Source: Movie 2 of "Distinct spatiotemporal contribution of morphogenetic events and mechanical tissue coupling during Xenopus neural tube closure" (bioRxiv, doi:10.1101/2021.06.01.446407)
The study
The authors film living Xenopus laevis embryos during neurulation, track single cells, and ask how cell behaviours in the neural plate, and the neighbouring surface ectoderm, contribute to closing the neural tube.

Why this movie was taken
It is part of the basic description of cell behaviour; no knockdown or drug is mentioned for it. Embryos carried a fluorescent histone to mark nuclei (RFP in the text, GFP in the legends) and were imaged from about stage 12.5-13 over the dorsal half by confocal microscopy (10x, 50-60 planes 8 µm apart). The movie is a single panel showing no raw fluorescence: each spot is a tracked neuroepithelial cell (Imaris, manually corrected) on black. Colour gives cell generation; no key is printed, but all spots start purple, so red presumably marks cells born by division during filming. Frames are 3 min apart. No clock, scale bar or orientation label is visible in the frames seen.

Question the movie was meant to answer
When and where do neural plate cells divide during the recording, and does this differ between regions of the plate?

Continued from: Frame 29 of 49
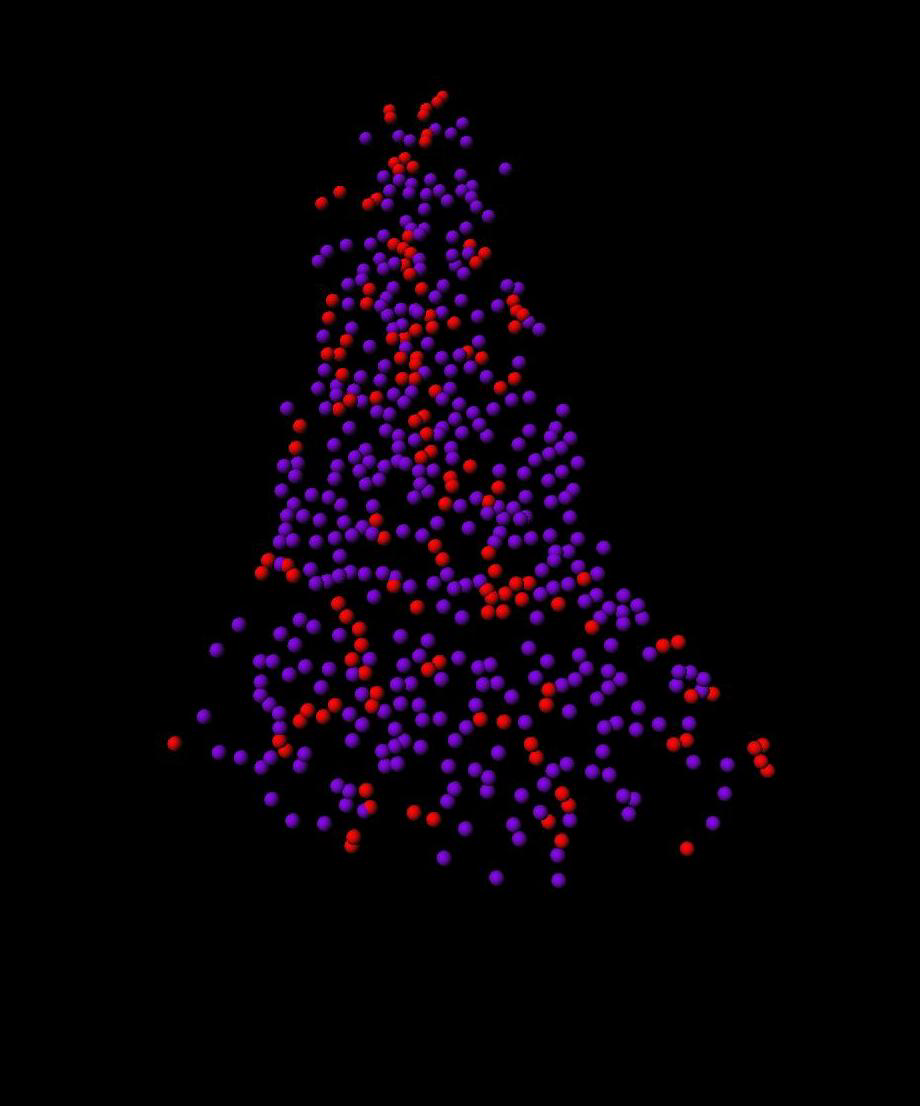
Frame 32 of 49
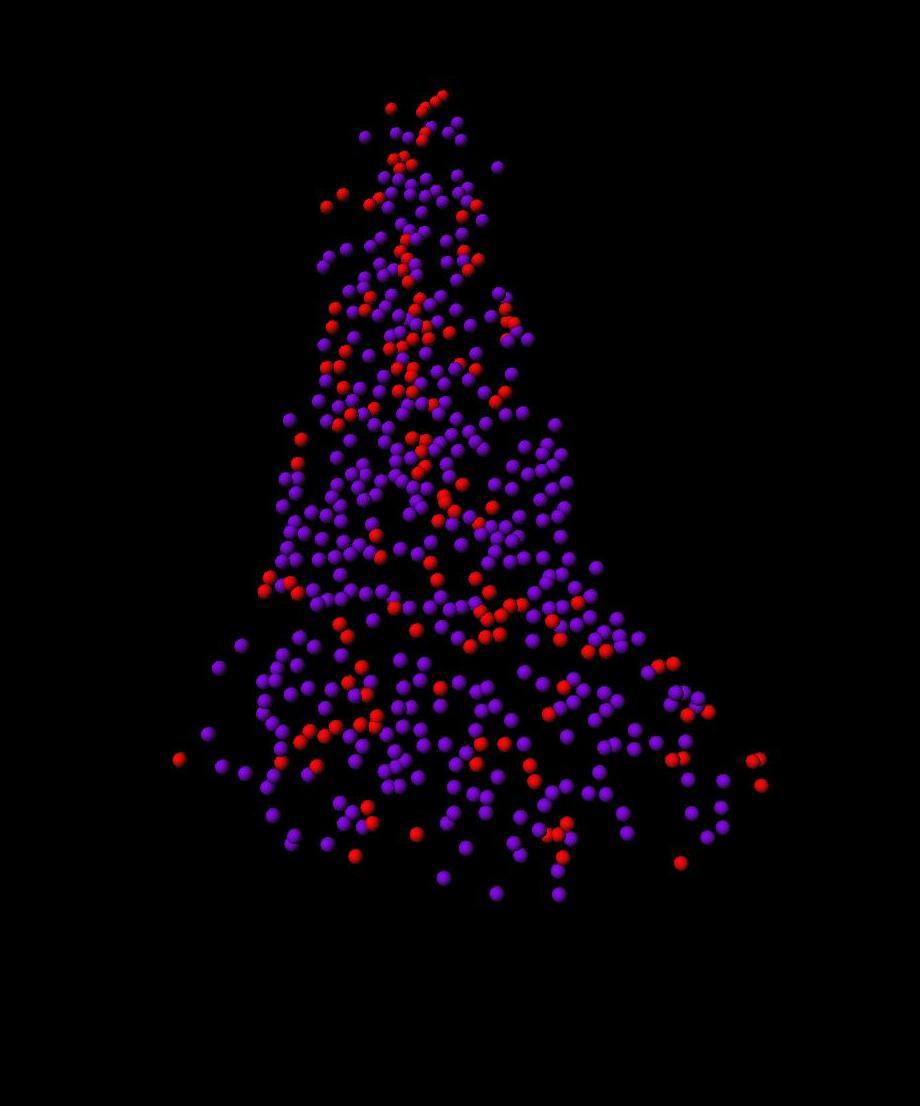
Division in the neural plate continues sparsely, mostly in its middle and flared half. About five or six families appear in nine minutes, counting cautiously because several begin with only one tracked daughter, and only one is a clear new pair in the caudal half, on its flank beside an older family. Another daughter appears where two families in the flared half already lie side by side, leaving a row of about seven; a group of this size can arise by chance once daughters are this common. A few older daughters also vanish, probably through tracking loss. No redivision is visible, even among daughters nearly 90 minutes old.

The caudal half narrows by about 4% and lengthens by about 5%, while the rostral half narrows by about 2%. Mid-plate cells are carried slightly farther than those at the flared end, so that half shortens slightly. It may be compressed by the extending caudal half, though foreshortening over the curved embryo could look the same. Convergent extension thus continues with few local divisions, again pointing to intercalation.

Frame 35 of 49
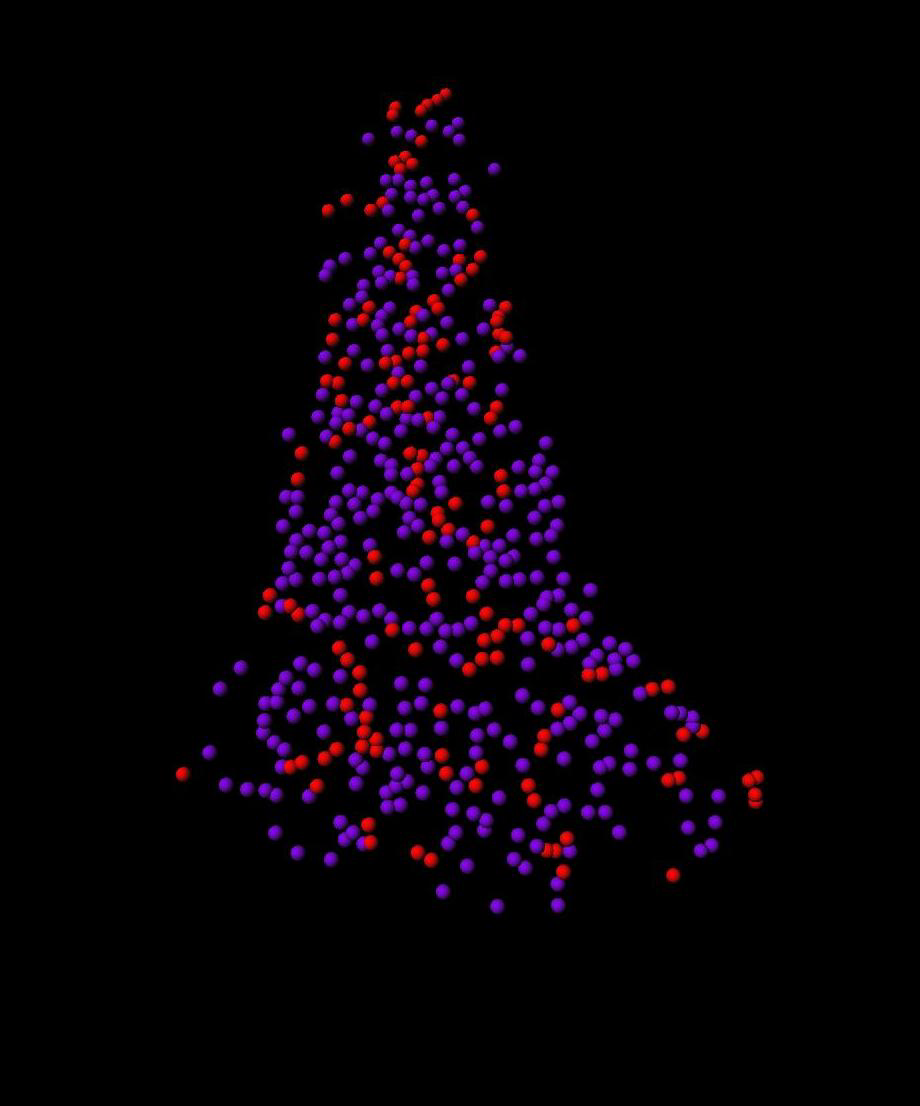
Neural plate cells divide more rarely now, and clear new families arise mainly in the caudal half. I count about four in nine minutes: one pair inside the flared half at frame 33 and, by frame 35, fresh pairs in the caudal half and on the mid-plate flank. Several lone daughters of the previous interval also gain a sister, which supports counting them as recent divisions. Most new sisters align lengthwise or obliquely. Two older families in the flared half now touch and form a group of about 14 daughters, but touching families are expected when daughters make up more than a quarter of the tracked cells. None has visibly redivided, even more than 90 minutes after birth.

The caudal half narrows by about 3% and lengthens by about 4%. Its narrowing looks one-sided, but the whole half also drifts sideways by several micrometres' worth of cell spacing at most, which would hide movement of the other flank. The rostral half narrows by 1-2% and shortens by about 2%, again consistent with compression by the extending tissue or foreshortening. The lengthening still suggests intercalation.

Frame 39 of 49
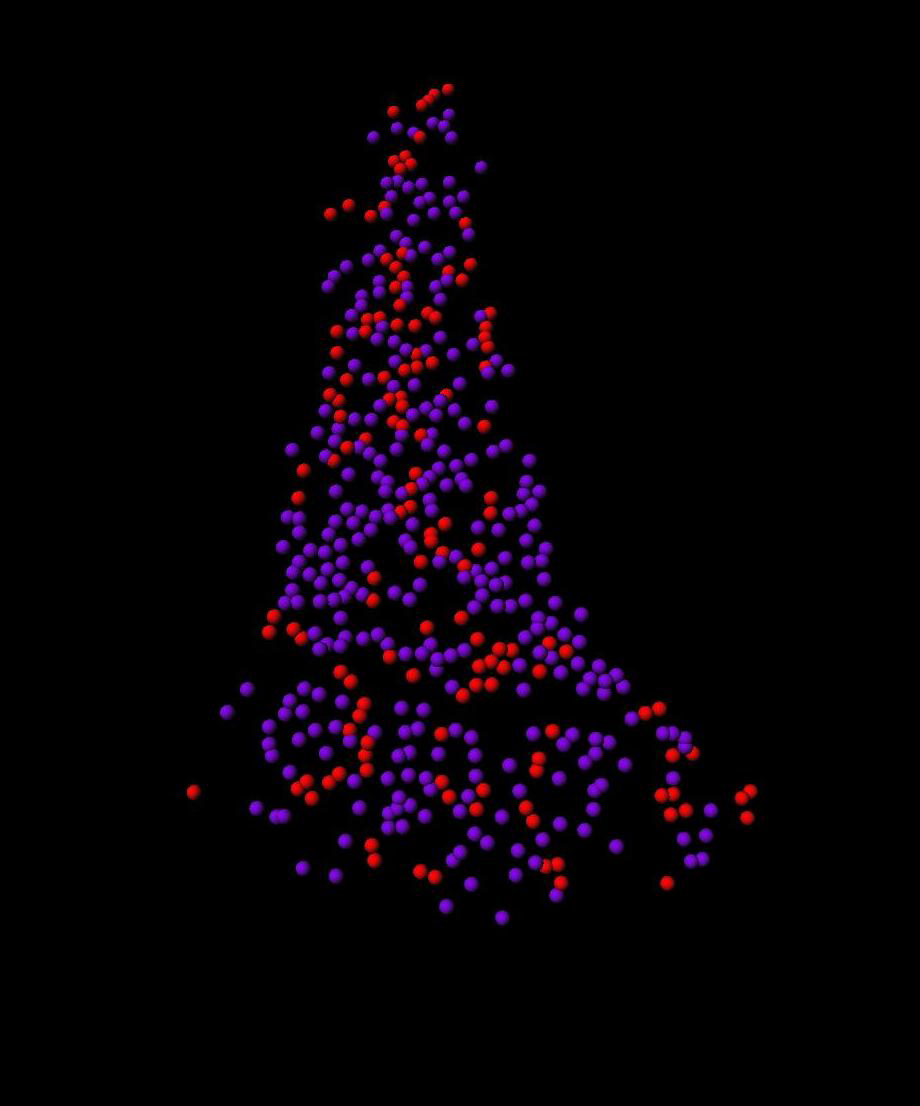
The neural plate keeps converging and extending while few new divisions appear. I count only about two to four births in 12 minutes, including lone daughters gaining sisters, against about ten in a typical earlier stretch of that length, and the total number of daughters has hardly changed since frame 29. The pace has therefore probably fallen. Cells drop from tracking, mostly toward the flared end, and could hide some divisions, but the caudal half, where few tracks are lost, also yields few. One new pair arises beside an older pair on the flared flank at frame 38, with its sisters crosswise. None visibly redivides up to about 110 minutes after birth, so their cycle is probably longer.

The caudal half narrows by about 6%, more near its tip, and lengthens by about 5%, still pointing to intercalation. The rostral half narrows by about 3-4% and shortens by about as much, more than before. The shortening is strongest in its outermost cells, which now lie close to the visible rim of the embryo, so foreshortening over the curve probably contributes; compression by the extending tissue could add to it.

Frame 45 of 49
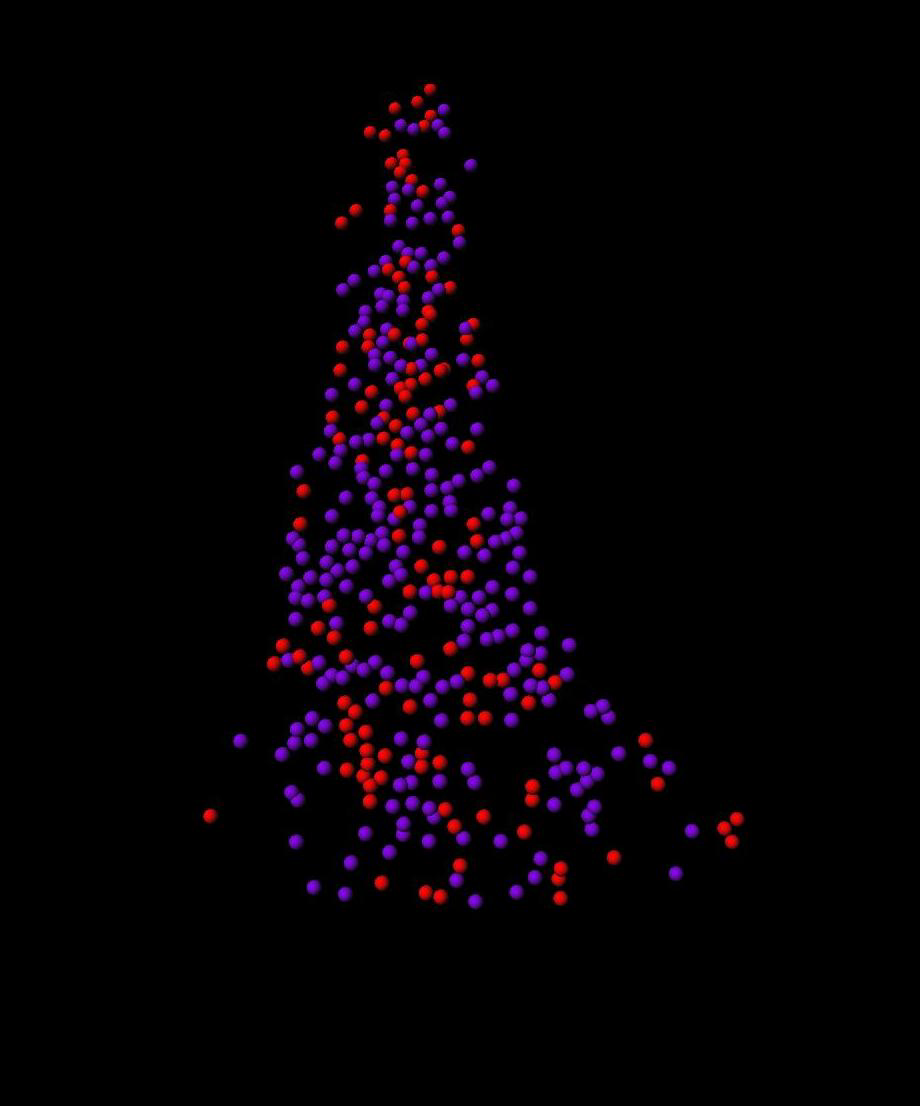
Neural plate cells resume dividing in both halves while the plate keeps converging and extending. At least a dozen families appear in 18 minutes, about the early pace and, because fewer undivided cells are still tracked, at least as high a rate per cell. The slowdown of the previous intervals was therefore a temporary lull. A mid-plate family gains daughters at frame 41, new births follow on the adjoining flank and near the narrow tip, and several arise around frame 44 in the flared half, lengthening a column of older daughters. No third generation is visible even about two hours after the first divisions, so most cells probably divide at most once in this recording.

The caudal half loses about 8% of its width, roughly twice that near its tip, and gains 6-7% in length, still pointing to intercalation. The rostral half now narrows by about 6% too, while shortening by about 5%, chiefly among the cells nearest the embryo's rim; since rearrangement alone should lengthen it, folding or foreshortening probably contributes. Many tracks disappear there, so its later divisions are probably undercounted.

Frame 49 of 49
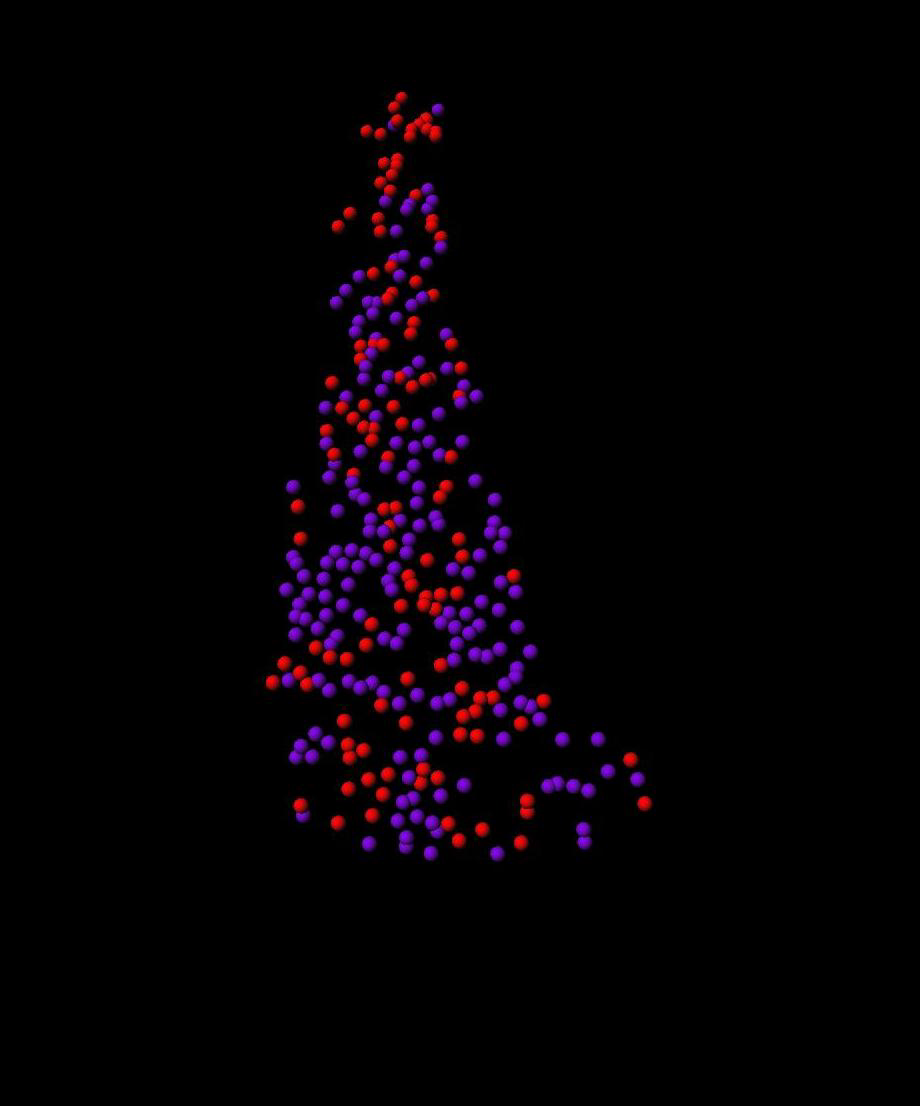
Neural plate cells continue to divide, now mostly in the caudal half. Of roughly seven families appearing in 12 minutes, two or three arise at the narrow caudal tip, where most tracked cells are now daughters, and others on the mid-plate flank. By contrast, the opposite mid-plate flank keeps a sizeable patch of undivided neighbours. The result looks patchy, but independent divisions scattered among this many cells would leave patches much like these.

Daughters make up about two fifths of tracked cells, so perhaps a quarter to a third of the surviving lineages have divided. The two halves are alike, at about 39% daughters caudally and 42% rostrally. No distinct third generation appears; one mid-plate daughter gains a close companion in the last frame, probably a late-tracked sister, though redivision is possible. Many outer flared-end tracks end, so divisions there are undercounted.

The caudal half still narrows by about 6% and lengthens by 3-4%; the rostral half narrows by about 5% but shortens. Caudal convergent extension has therefore persisted through changing sites of mitosis, which supports intercalation as its likely driver but does not exclude a contribution from division.

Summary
The Xenopus neural plate reshapes while its cells divide singly, and this movie follows both by tracking nuclei for about 144 minutes. Divisions are visible from frame 2 (3 min) and continue to the last frame, with a probable lull around 90-115 min and a recovery afterwards. No mitotic wave crosses the plate. By the end, daughters make up about two fifths of tracked cells, so perhaps a quarter to a third of surviving lineages have divided, and no clear third generation appears.

Meanwhile the narrow half, which the authors' companion movie labels caudal, converges and extends throughout: it loses about half its width and nearly doubles in length. The rostral, flared half is carried ahead toward the head, narrows by about 30% overall, most steeply late, and shortens by about 15%. Caudal nuclei keep the same spacing in both directions despite this strain, and cells there change nearest neighbours more than rostral cells do, as expected from the intercalation known in the Xenopus neural plate (PMC6115189). Embryo tilt and curvature affect these projected measurements, especially at the rostral edge.

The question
Neural plate cells divide throughout the recording and in every region: midline, flanks, caudal half and rostral half. Proliferation is uniform between the halves. I count about 64 divisions caudally and 58 rostrally, which is about 15% of undivided tracked cells per hour in each. Apparent swings, such as the caudal excess at frames 9-10 or the rostral excess at frames 21-23, are no larger than chance allows. The rate varies somewhat in time, falling in both halves around frames 30-39 and returning by frames 40-45. Since division is alike in the two halves but convergent extension is not, a regional difference in proliferation cannot explain the caudal narrowing and lengthening. This is one embryo, and many flared-end tracks end late, so late rostral divisions are undercounted.

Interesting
1. Families often lie side by side, as in the flared-half column (frames 26-44), which suggests shared cell-cycle timing. Yet cells that divide are no closer to earlier families than undivided cells are, and neighbouring divisions are no closer in time than chance. I am fairly sure there is no strong clustering; a weak one could be missed. Photoconverted early clones combined with a cell-cycle reporter would test for it.

2. The caudal half keeps converging whether births are frequent or rare, including through the lull, so division seems neither to pace nor to stop it. Other work agrees: blocking division with hydroxyurea and aphidicolin from stage 13 to 25 left head and trunk development normal (PMC13144160). Sisters separate crosswise less often than lengthwise or obliquely, in about 20 of 97 pairs, so division may still add a little length. Measuring intercalation and tissue strain in division-blocked embryos would show how much.

3. The rostral half shortens as the caudal half extends, most strongly in its outermost cells near the embryo's visible rim (frames 29-49). This favours foreshortening over the curve, though compression or folding may add to it. Three-dimensional surface distances would separate these, and a laser cut between the halves would test for pushing.

